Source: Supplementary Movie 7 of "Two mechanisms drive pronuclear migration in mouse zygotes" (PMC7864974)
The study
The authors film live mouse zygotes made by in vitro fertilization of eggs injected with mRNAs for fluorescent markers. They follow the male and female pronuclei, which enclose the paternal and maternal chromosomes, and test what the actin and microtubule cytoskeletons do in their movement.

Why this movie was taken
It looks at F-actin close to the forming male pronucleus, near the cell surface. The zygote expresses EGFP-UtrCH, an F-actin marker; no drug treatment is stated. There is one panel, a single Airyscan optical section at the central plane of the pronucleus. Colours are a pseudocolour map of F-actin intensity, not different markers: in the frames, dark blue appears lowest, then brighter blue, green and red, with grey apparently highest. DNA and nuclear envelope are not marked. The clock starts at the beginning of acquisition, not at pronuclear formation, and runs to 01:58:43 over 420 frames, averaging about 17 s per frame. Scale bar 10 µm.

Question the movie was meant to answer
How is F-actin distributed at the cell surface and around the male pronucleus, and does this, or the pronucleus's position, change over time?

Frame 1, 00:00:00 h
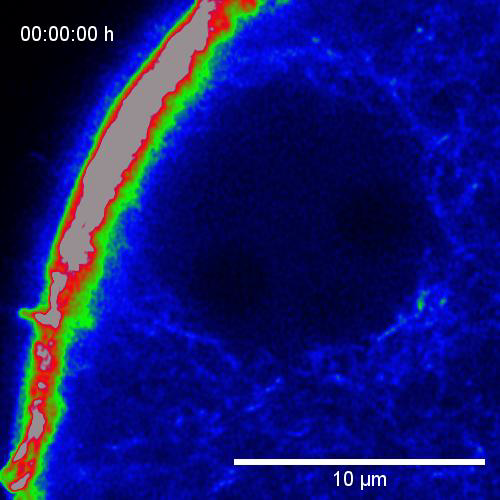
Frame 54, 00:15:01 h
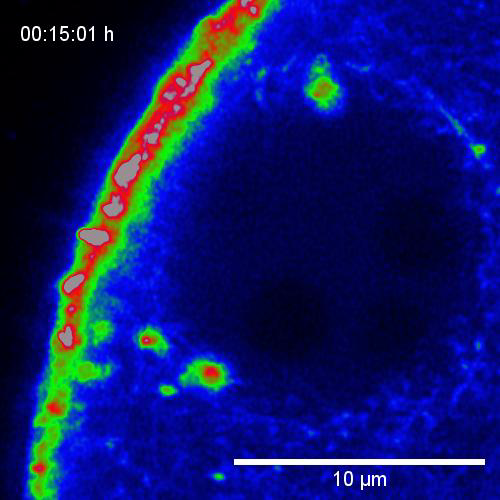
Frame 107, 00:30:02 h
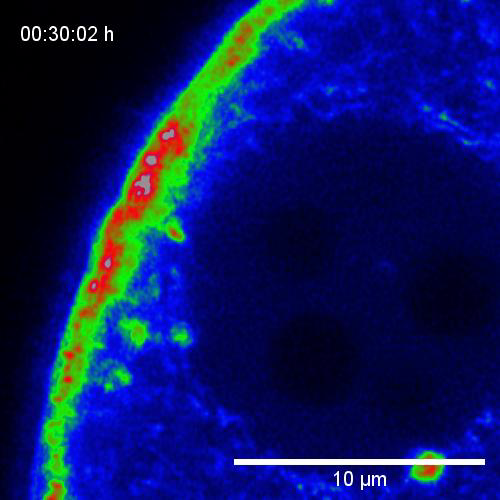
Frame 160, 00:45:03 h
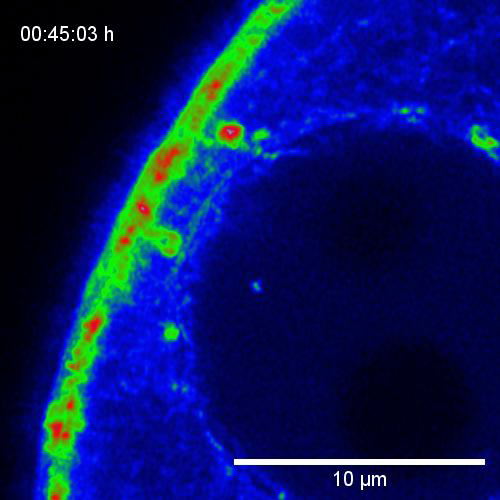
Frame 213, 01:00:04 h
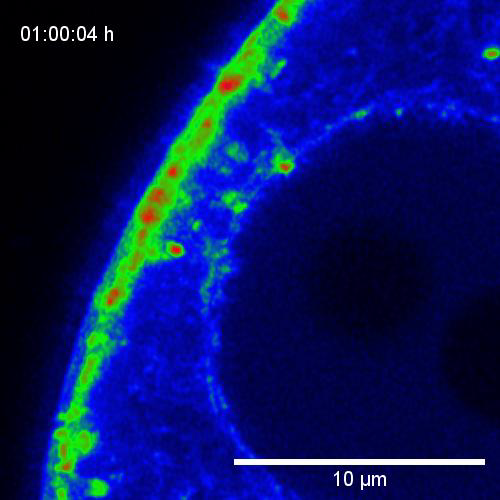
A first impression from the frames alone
A mobile actin body repeatedly loses and regains its F-actin while travelling about 5 µm along the pronucleus. Seen: a body about 1 µm wide, at times ring-like, moves along the pronuclear margin at about 0.6 µm/min while dimming and rebrightening, and cell drift is far too small to explain this. Established: Spire and Formin-2 can nucleate actin on Rab11a vesicles in mouse oocytes, and actin can recoat endosomes in other cells. Inference: a lasting membrane carrier may pass through cycles of actin assembly and disassembly, acting as an excitable unit. The frames do not show whether the pulses propel it or only accompany transport.

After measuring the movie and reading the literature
One actin-rich body fades and rebrightens while moving
In one fertilized mouse egg, one micrometre-sized actin-rich body beside the sperm-derived nucleus clearly dims and brightens again once while moving several micrometres; whether its actin is really lost and rebuilt, or it partly leaves the single imaged plane, is not settled.

The test that would decide this, following the body in three dimensions with a membrane marker, cannot be done: the movie is one plane with one actin probe. What follows concerns one body in one zygote.

Near the flattening fertilization cone, one actin-rich body is seen pulling off the cortex and rounding up at frames 12-30. The body in question travels a similar route at frames 49-85, along the lower flank of the male pronucleus. Its own birth was not traced.

Its dimming and recovery are real in the pixels. On an ordinal scale read from the colours it goes 2.30, 1.80, 2.58, 1.29 and 1.66 at frames 50, 54, 60, 69 and 71; cytoplasm is 0.76 and noise 0.08. Some actin signal always remains. At frames 72-73 two dim bodies touch and the track jumps 0.65 µm, so the strong recovery by frame 83 may be a partner's. One deep cycle is secure; 'repeatedly' is not.

Is it focus? Against that, edges stay narrow when dim, and brightness does not follow the cortex, cytoplasmic sharpness or one neighbour. For it, the area above a fixed level falls from 1.13 to 0.49 µm² and the half-radius from 0.5 to 0.4 µm, radial averages show no hollow centre, and brightness correlates at -0.40 with pronuclear background, though weakly after differencing. I had no measured out-of-focus body to validate the test. A second travelling, flickering body is diffuse and may be a focus case. I favour a partly lost and regained shell at about 55%, focus at 30%.

The body moves 5.8 µm, but the nucleoli shift about 1.5 µm too, leaving about 4.4 µm. Speed is unrelated to brightness, so nothing shows that pulses propel it; local inward flow, reported in the paper, may carry it.

No other movie repeats the cycle: 0 of 2. Ringed bodies occur in 2 of 3 other F-actin panels, mostly fading; none was seen in the DMSO panel.

Fig. 4f shows bright bodies from this movie at 9:06 min, unmarked, and skips the episode; the text mentions transient patches. Supplementary Fig. 4h was unavailable. Actin-coated macropinosomes that uncoat and are squeezed inward are known in cultured cells (PMC8590015). What may be new is a regain of actin in a zygote. Membrane identity, nucleators and excitability are untested.

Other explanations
1. Movement through the focal plane, about 30% as main cause for this body. For: single section; area and half-radius fall when dim; pronucleus moves; second body is diffuse by eye, sinks to cytoplasm level at f70-82 and is sharp-rimmed only at f92-93. Against: edges not broader, no common change with one neighbour or cytoplasm sharpness. Not excluded.
2. Several bodies in succession: about 50% for the late recovery (f73-83), since two bodies meet at f72-73; about 10% for f49-71, where steps are 0.09-0.39 µm.
3. Local flow or pronuclear rotation carries it: about 40% as main transport. For: nucleoli shift 1.5 µm; second body goes the same way at 0.55 µm/min; paper reports local inward flow by PIV. Against: body moves about four times as far as the nucleoli.
4. Cortical actin fragment without membrane, about 20%. For: no hollow centre in radial averages. Against: crescents by eye; hollow ring in nocodazole panel, a different body.
5. Saturation or display scaling: clips peak heights, but the f69 dip lies in unsaturated colours.
(Rivals overlap, so figures do not sum to 1.)

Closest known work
Nearest opened: PMC8590015 (passages): actin-coated macropinosomes in RPE1 cells leave ruffles, lose the coat and are squeezed inward through gaps. Same: patchy actin shell, inward travel. Differs: membrane marked, single transient actin peak, no recoating in passages read. Left as new: the setting (mouse zygote) and one possible regain of actin, unproven.
PMC7864974 (source, opened): transient subcortical F-actin patches, same movie; no single-body analysis.
Abstracts only: PMC5056443, PMC11076292, actin cycling and comets on mitochondria; PMC5483015, actin shell round a membranous compartment.
Leads from memory, not found by search: Yam and Theriot 2004, repeated actin assembly on phagosomes; Taunton 2000, endosome rocketing in Xenopus eggs. The first, if recalled correctly, already covers the behaviour in another cell.

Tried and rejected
Pulse-driven propulsion: no support. Regular oscillator: no credible period. Global focus or brightness fluctuation: little shared change, except r -0.40 with pronuclear background (-0.14 differenced). Second body as independent proof: not used, diffuse and crossed by the scale bar. Full cycle in Movies 8 and 13: not found. Tracks that slid onto cortex (Movie 8 after f40, a neighbouring body in Movie 7) were discarded. Nocodazole stationarity as evidence for microtubule transport: rejected, one ring, female pronucleus, no matching control ring.

